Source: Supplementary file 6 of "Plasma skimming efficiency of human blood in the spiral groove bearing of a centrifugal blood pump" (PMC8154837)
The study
The authors circulate donated human blood at 37 °C through a closed loop driven by a transparent, hydrodynamically levitated centrifugal pump (4000 rpm, 5 L/min). They film the bottom spiral groove bearing, in the narrow gap under the spinning impeller, to compare the hematocrit over a bearing ridge with that of the circulating blood.

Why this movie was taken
It is one of a series at different circulating hematocrits, set by adding phosphate buffered saline; here about 10%. The view is a single panel of unlabelled blood, by high-speed microscopy with xenon light through a zoom lens. The camera was set to show one groove and one ridge; the text does not say which side of the frame is which. Pixels showing red blood cells are counted to give the occupancy of the ridge. Recording was at 15,000 frames/s with a 1/900,000 s shutter; the movie's playback rate and scale are not stated, and many frames appear to be repeats.

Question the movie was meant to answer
At this circulating hematocrit, how much of the ridge area is occupied by red blood cells, and does this vary as the impeller rotates?

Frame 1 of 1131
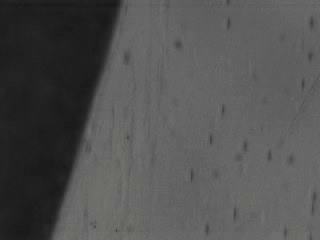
Human red cells, flexible discs about 8 µm across and packed with light-absorbing haemoglobin, are being carried through the film of diluted plasma that holds a spinning impeller off its housing. The bearing's spiral grooves draw blood in and build pressure, while the ridges between them leave only a thin, strongly sheared gap. In small vessels, deformable red cells drift away from walls and leave a plasma-rich layer, so narrow side branches receive fewer cells than the parent vessel. The experiment asks whether the ridge gap skims plasma in the same way, which could spare red cells from damaging shear.

At this moment few cells occupy the bright area, which is probably the ridge: some twenty distinct dark bodies lie well apart, sparse for blood of about 10% haematocrit. The uniformly dark area is probably the groove, where deeper blood could absorb more light, although the pump surface itself could also be dark. Many cells appear as slim spindles sharing one axis, consistent with shear stretching and aligning them, though edge-on orientation or motion during the microsecond exposure could contribute. Rounder, blurred bodies could be cells at another depth or marks on a surface. One still frame cannot show flow direction or variation with rotation.

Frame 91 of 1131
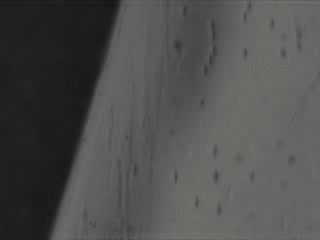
The ridge gap admits red cells in surges rather than at a steady rate. From a sparse start it stays almost empty, then within a few frames fills with about 260 cells, crowding first beside the dark area and a moment later farther out. Numbers dip to about 160, recover to some 230, collapse to about fifty, and after a weak return of nearly ninety fall to around thirty. Occupancy therefore varies strongly, and a single frame cannot represent the ridge. The ridge edge stays fixed, so the grooves are probably on the stationary housing while the impeller sweeps past; a slight impeller tilt or whirl could alternately widen the gap and squeeze cells out, though uneven supply from the groove is also possible. With repeated frames, one surge cannot be tied to one revolution.

The cells remain aligned, often in short files, as expected in strong shear. The broad shadow now crossing the ridge is probably the impeller surface, not blood. Several rounder, blurred bodies never move, so they are probably surface marks or adherent material, not flowing cells.

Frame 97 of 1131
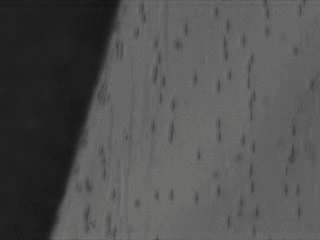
The ridge gap is taking in red cells again, and their movement shows where they come from. The count climbs from about thirty to roughly seventy, well short of the earlier surge's peak. Between consecutive recordings the same pattern of cells reappears about ten cell lengths farther along its shared axis. The ridge edge slants away from that path by about 16°, so the flow carries cells from the groove onto the ridge. The strip beside the groove, nearly cell-free at the start, now holds clusters at the edge, and cells farther across the ridge trace back to the groove edge upstream. The impeller's shadow sweeps away from the groove as numbers rise, but this timing alone does not show that the gap widened.

The cells stay slim and co-aligned, and several now travel end to end in a long file. The arrangement persists as the cells move, so members of a file share nearly the same speed and probably the same depth. Strong shear usually breaks up rouleaux, and saline dilutes the plasma proteins that promote them, so these files are probably cells sharing a streamline rather than sticking together.

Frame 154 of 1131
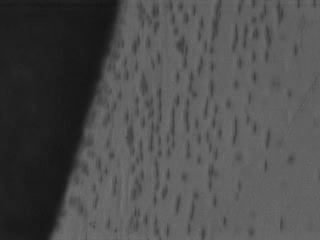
The ridge gap goes through two near-emptyings and refills, so the first surge was not a one-off. The intake in progress hovers at about seventy to ninety red cells, strengthens to some 145, then drains until only ten or twenty remain. A brief, weak pulse of about eighty follows: its cells gather along the groove edge, cross to the far ridge within a few frames and leave. The ridge is again reduced to about ten cells before a new crowd of well over a hundred pours in.

That crowd is densest beside the groove and thins with distance from it. This gradient, like the crossing of the weak pulse, is what flow from the groove edge onto the ridge should produce; the nearly cell-free strip left along the edge as each pulse drains is its trailing end. Cells at the edge look rounder and blurrier, perhaps because they are at another depth or not yet aligned; farther in, they are slim and often in files.

The near-empty and crowded ridges both lack the broad shadow, so its position does not reliably predict occupancy. Periodic gap changes or pulsed groove supply could both explain the repeat.

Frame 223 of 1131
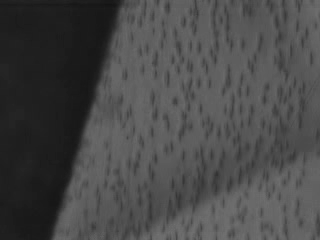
Red cells enter the ridge gap in pulses that start beside the groove and are then carried outward. The groove-side crowd grows to about 280 cells across the ridge, dips, returns to some 230, then thins to a few tens, with a weak intake of about eighty on the way. A new dense band forms along the groove while the far ridge stays nearly empty, and within a few frames the ridge fills to more than 300 cells, its fullest so far. By now the count has begun to ease from that peak. The repeated order fits spillover along the groove edge, whose strength rises and falls.

In the full ridge, cells remain co-aligned but look shorter, with fewer long files. Lower shear in a temporarily wider gap could explain this, as could a change in cell orientation or depth. Cells crowd both sides of the returning shadow's edge, so the shadow does not mark a barrier to them.

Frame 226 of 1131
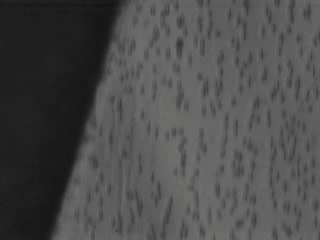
The ridge gap stays crowded but admits slightly fewer red cells than a moment ago, some 240 against more than 300 at the recent peak, so this pulse has a brief trough. A wholly different set of cells now occupies it: none can be matched to the previous image, while the fixed marks remain. Just before, consecutive recordings shared cells that had moved by about half the field. Nothing matches here because at least one recording lies between these images and the cells have travelled right through. Cells thus cross the ridge in a handful of recordings, and occupancy reports how many are entering, not how many linger.

Cells again line up in wavy files, especially away from the groove, while many between them remain short. Files and short cells thus coexist in a full ridge, which weakens my suggestion that fewer files meant lower shear in a wider gap; chance spacing or depth may explain it. The shadow fades from the far ridge while the cells stay crowded, so its passage does not by itself gate entry.

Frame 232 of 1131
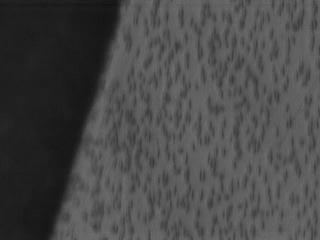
The ridge gap is taking in more red cells again. Occupancy climbs from about 240 to roughly 350 cells, the densest state yet, with each fresh set generally more crowded than the last. The previous state was therefore a shallow trough between two crests of one large intake.

Cells fill the ridge broadly, and the thickest clusters lie just inside the groove edge, which fits continued spillover from the groove. There, blurred and sharp cells overlap, so the film probably holds cells at more than one depth. Cells per area depend on both local haematocrit and film thickness, so a wider gap or richer inflow could each explain the rise. Overlap also means that counting dark pixels will increasingly underestimate cell number.

The cells remain co-aligned, so strong shear probably persists, but the long files are less distinct. Crowding may simply obscure them, or collisions between sheared cells may scatter them sideways.

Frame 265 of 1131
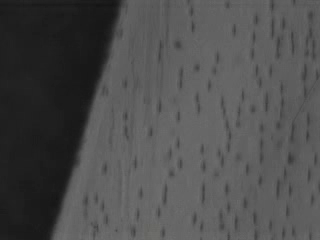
The ridge gap now drains: red cells leave faster than the groove replaces them. Occupancy stays near its peak of over three hundred cells for a while, then falls unevenly to about a hundred. The groove side thins first and most, while the remaining cells lie mainly on the far ridge. That is the expected tail of a pulse if entry from the groove weakens and the last cells admitted are carried outward. A narrowing gap could also cut entry, and these images cannot separate the two.

As the crowd thins, the cells again appear slim and sharp, travelling end to end in files, some of them kinked. This supports crowding as the reason files were lost, either by hiding them or because collisions scattered cells sideways; a thinner gap with stronger shear could also contribute. Fine streaks near the groove, exposed by the clearing, run parallel to the cells. They persist while cells are replaced, and their fine detail does not slide along them, so they are probably marks on the stationary housing rather than on the impeller.

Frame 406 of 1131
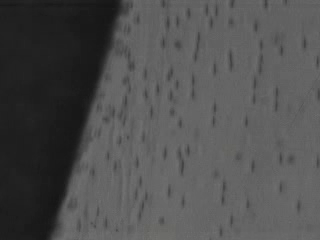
The ridge gap empties almost completely twice, and between the two it receives a full pulse of red cells. The fall I called a pulse's tail was not its final drain: after a dip to about eighty, the ridge rebounds to some 270 cells. The groove side then clears first, the last cells lie farther out, and almost none remain for many frames. A band along the groove next spreads across the ridge within a few frames to about 270 cells, drops to eighty, returns to some 210 and disappears, its last files leaving over the far ridge. After another near-empty spell, broken by a few tens of cells, about ninety return. With so few cells left at the minima, the film there is nearly pure diluted plasma, as strong skimming would produce, although a momentarily thinner gap could also exclude cells.

The new cells are densest along the groove, again favouring spillover. Several there are broad with pale centres, unlike the slim cells farther in. They may be biconcave discs not yet turned or stretched by shear, though defocus could mimic this. Unequal pulses could reflect impeller whirl combined with rotation, or uneven groove supply.

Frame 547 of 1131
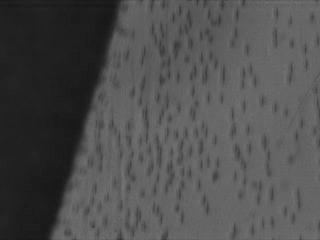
The ridge gap repeats, almost pulse for pulse, what it did at the start of the movie. The intake begun along the groove grows to about 280 red cells, dips, recovers to some 215 and falls to about forty. Weaker intakes follow, the largest near 160, then the ridge nearly empties, admits a brief eighty or so, and empties again before about 290 cells pour in. They dip and now stand near two hundred. The same rises and falls came in the same order and with similar sizes about 376 frames earlier, which favours a recurring cause over random supply. The present crowd is densest on the groove-side half and sparse on the far ridge, so this second crest has probably not yet been carried outward.

During the sparse spells, several cells travel in one file across nearly empty plasma. Such order among so few cells makes chance spacing, which I offered earlier, less likely; they may have left the same point on the groove edge in succession. Gaps between some of them argue against rouleaux. Broad cells recur at the edge in separate pulses, so cells there may not yet have turned or stretched into the ridge shear, though a different depth remains possible.

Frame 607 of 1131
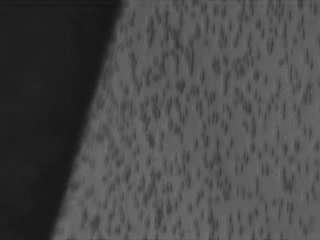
The ridge gap goes from one large pulse of red cells, through a low point, into its fullest state. The crowd on the groove-side half is first carried across the far ridge while total occupancy changes little, then collapses to some forty cells. The next intake packs cells along the groove edge, with fewer beyond, then covers the ridge with well over three hundred, with a brief trough on the way. This further supports intermittent spillover from the groove, and it repeats the peak seen about 376 frames earlier.

During filling, many cells near the groove look broad, some with pale centres. At the peak, short, aligned cells overlap with blurred ones, so occupancy probably again underestimates cell number. The fine housing streaks, clear on the sparse ridge, fade in the crowd, probably because cells hide them.

Dark bodies several cells wide flash over the ridge, each seen in single images. They are features of the impeller, not clumps in the blood: bodies at the same distances from the groove appeared about 376 frames earlier, at the same stages of the pulse sequence. The impeller has therefore come round once, and this sequence spans one revolution.

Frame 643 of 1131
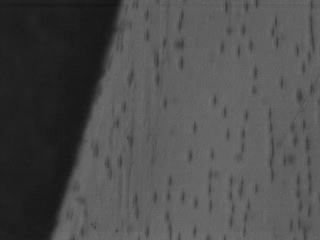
The ridge gap holds its peak for a while, then drains as red cells leave faster than new ones enter. Well over three hundred cells persist at first. The count then drops steeply to about two hundred, pauses, and falls to around a hundred. The decline is again uneven, which would fit a supply that fluctuates as it fails, though a gap closing in steps is equally possible.

The remaining cells gather mostly on the far ridge, travelling in long, slim files, while the middle has large areas of nearly pure plasma. A few broad, pale-centred cells linger along the groove edge, where entry has probably dwindled rather than stopped.

The streaks near the groove reappear as the crowd thins. A fine oblique line on the far ridge also stays put as cells are replaced, so it is probably a scratch on the stationary housing, as the streaks are.

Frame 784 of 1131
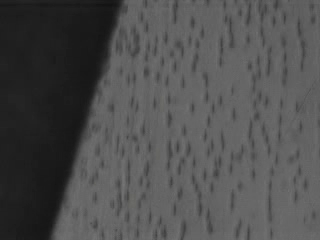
The ridge gap takes in two more full pulses of red cells, each followed by near-emptiness, and then begins another. About a hundred cells rise to some 270, then drain over the far ridge in files until almost none remain for many frames. A band along the groove next spreads outward to nearly 300 cells, falls to about a hundred, recovers to some 200 and clears. After a near-empty spell with only a brief trickle, about two hundred return. The same two pulses, gaps and trickle came one impeller turn earlier at nearly the same sizes, so the cause is tied to rotation rather than to random supply. Counted over a whole turn, there are six main intakes, roughly 63 movie frames apart and very unequal. Six impeller vanes could pace them, with tilt grading their size, but the images do not show what does.

The new crowd reaches the far ridge, with slim files there and several broad, pale-centred cells still at the groove edge.

The impeller's dark marks pass again at their expected moments, over sparse and crowded ridges alike, so the passage of a mark does not itself bring or exclude cells.

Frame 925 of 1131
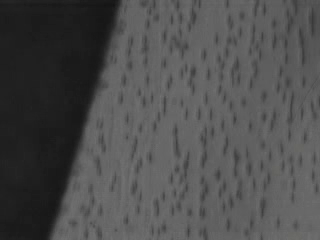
The ridge gap works through the first half of a third impeller turn and repeats the pulses of the two before it. About 280 red cells fall to 140, recover to some 235 and collapse to around thirty. The next intake is again the weakest, hovering below a hundred, reaching about 170 and draining to ten. A brief trickle passes, the ridge nearly empties once more, and close to 280 cells pour in, dip, and now stand near two hundred. Large, weak, large: the order and sizes match those that ended at frame 547, so they are set by the impeller's angle.

As each pulse fails, the last cells lie mainly away from the groove, whose edge clears. New cells then appear along that edge while the far ridge is nearly plasma, before slim, co-aligned cells and files cover the ridge. This again fits groove-side entry and outward transport.

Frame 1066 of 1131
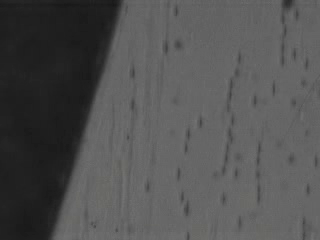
The ridge gap again runs its largest pulse and the smaller one that follows, as the impeller's angle predicts. Red cells drop from about two hundred to around fifty, mostly near the groove while the far ridge is nearly pure plasma, and then to some twenty or thirty. Over three hundred then fill the ridge, with a brief trough between two crests, fall to about eighty, rebound to over 250, and drain to some forty.

The same order surrounded the peaks near frames 232 and 607, and this third peak falls at the same 376-frame spacing. At 15,000 images per second, one turn at 4000 rpm takes 225 images. The cells' steps show that five movie frames hold three recordings, so 376 frames are about 225 recordings: one revolution, 15 ms. Tilt or uneven impeller features could then set each pulse, by changing either gap or groove supply.

The last cells travel far from the groove in slim files, leaving its edge almost clear. Ridge occupancy therefore needs averaging over whole turns.

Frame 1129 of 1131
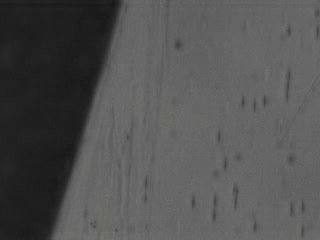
The ridge gap drains to nearly pure plasma, takes in another double pulse of red cells, then almost clears again. About forty cells dwindle to one or none, leaving mainly the fixed marks. Roughly a hundred return along the groove while the far ridge stays nearly empty, and within a few frames the crowd spreads outward and grows to about 270. As the groove side clears, the far ridge holds most of what remains; the count falls to about ninety, recovers to nearly two hundred, and collapses to about twenty, mostly slim cells on the far ridge. The order again fits spillover from the groove followed by outward transport.

The near-emptying, both crests and the collapse fall where the impeller's angle predicts and match the sizes of one and two turns earlier. Rotation therefore sets both timing and size of the pulses, although these images cannot tell whether it acts through groove supply or gap width.

Two dark bodies several cells wide pass together in the crowd. The same pair passed one turn and two turns earlier at this stage, so they are two marks on the impeller, not clumps of cells.

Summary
The bearing's grooves carry diluted blood beneath the impeller, while the ridges leave a thin, sheared gap whose film of cells and plasma supports it. Red cells crossed this gap in pulses. In each impeller turn there were six main intakes, about 63 movie frames apart and very unequal, peaking at roughly 260, 150, 280, 360, 270 and 280 cells. The ridge was almost cell-free between some of them (for example near frames 331, 705 and 1075). The whole sequence repeated every 376 frames. Dark marks on the impeller came round with the same spacing, and five movie frames hold three recordings, so this is one revolution (15 ms at 4000 rpm).

Cells moved about ten cell lengths per recording, close to half the speed inferred for the impeller marks, as expected near mid-depth of a sheared film. In a similar bearing with a 20 µm gap, such impeller-driven flow dominates over the ridge (PMC11345322). Their path crossed the groove edge at about 16°, from groove to ridge. Pulses therefore began along that edge, reached the far ridge about four movie frames later, and cleared in the same order. Impeller vanes, tilt or whirl could vary the gap, the supply or both. Slim, co-aligned cells are consistent with persistent strong shear, with some blur from motion.

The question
The movie answers this. Red cells covered from about 0.1% of the ridge, away from its edge, to about a third. The mean was about 11%, and the same in each of three turns (11.4, 11.8 and 11.3%). The absolute values depend on how dark a pixel must be to count: the mean ranged from 6 to 15% and the peak from about 20 to 40%, and overlapping cells lower the figure. Occupancy does vary as the impeller rotates: its course over one turn matched the next almost exactly (correlation 0.98), and impeller marks confirm the period. Companion movies at about 15% and 35% hematocrit repeat with the same period; at about 15% the ridge never emptied. Converting area occupancy to hematocrit also needs gap width and cell size (PMC11345322), so skimming efficiency cannot be read from this movie alone.

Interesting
First, red cells travel in files, some kinked, even across nearly empty plasma (frames 406, 643), and the arrangement persists from one recording to the next. Cells on a sparse ridge also share a narrower range of speeds than those in a crowd, so they probably lie near mid-depth. Flow may order them, or successive cells may leave one entry point; weak adhesion is less likely. The files are clear, their cause uncertain. Compare washed cells in albumin buffer with cells in plasma, and measure spacing against chance.

Second, cells at the groove edge often look broad with pale centres, while those farther in are slim (frame 406). Cells near the edge also move about a tenth more slowly, so they may enter nearer the stationary housing, then turn or stretch as they drift toward mid-depth. I am moderately sure of the pattern, less of the cause, because defocus could mimic it. Step the focus through the gap, track cells at higher frame rates, and compare chemically stiffened cells.

Third, six unequal intakes recur in each turn, with the same one always weakest and the same one always fullest. Six vanes with a slight tilt could do this, but nothing here shows the vanes or the gap. I am sure of the pattern, not of its cause. Record gap sensors with the images, change the vane number, and compare ridges around the bearing.

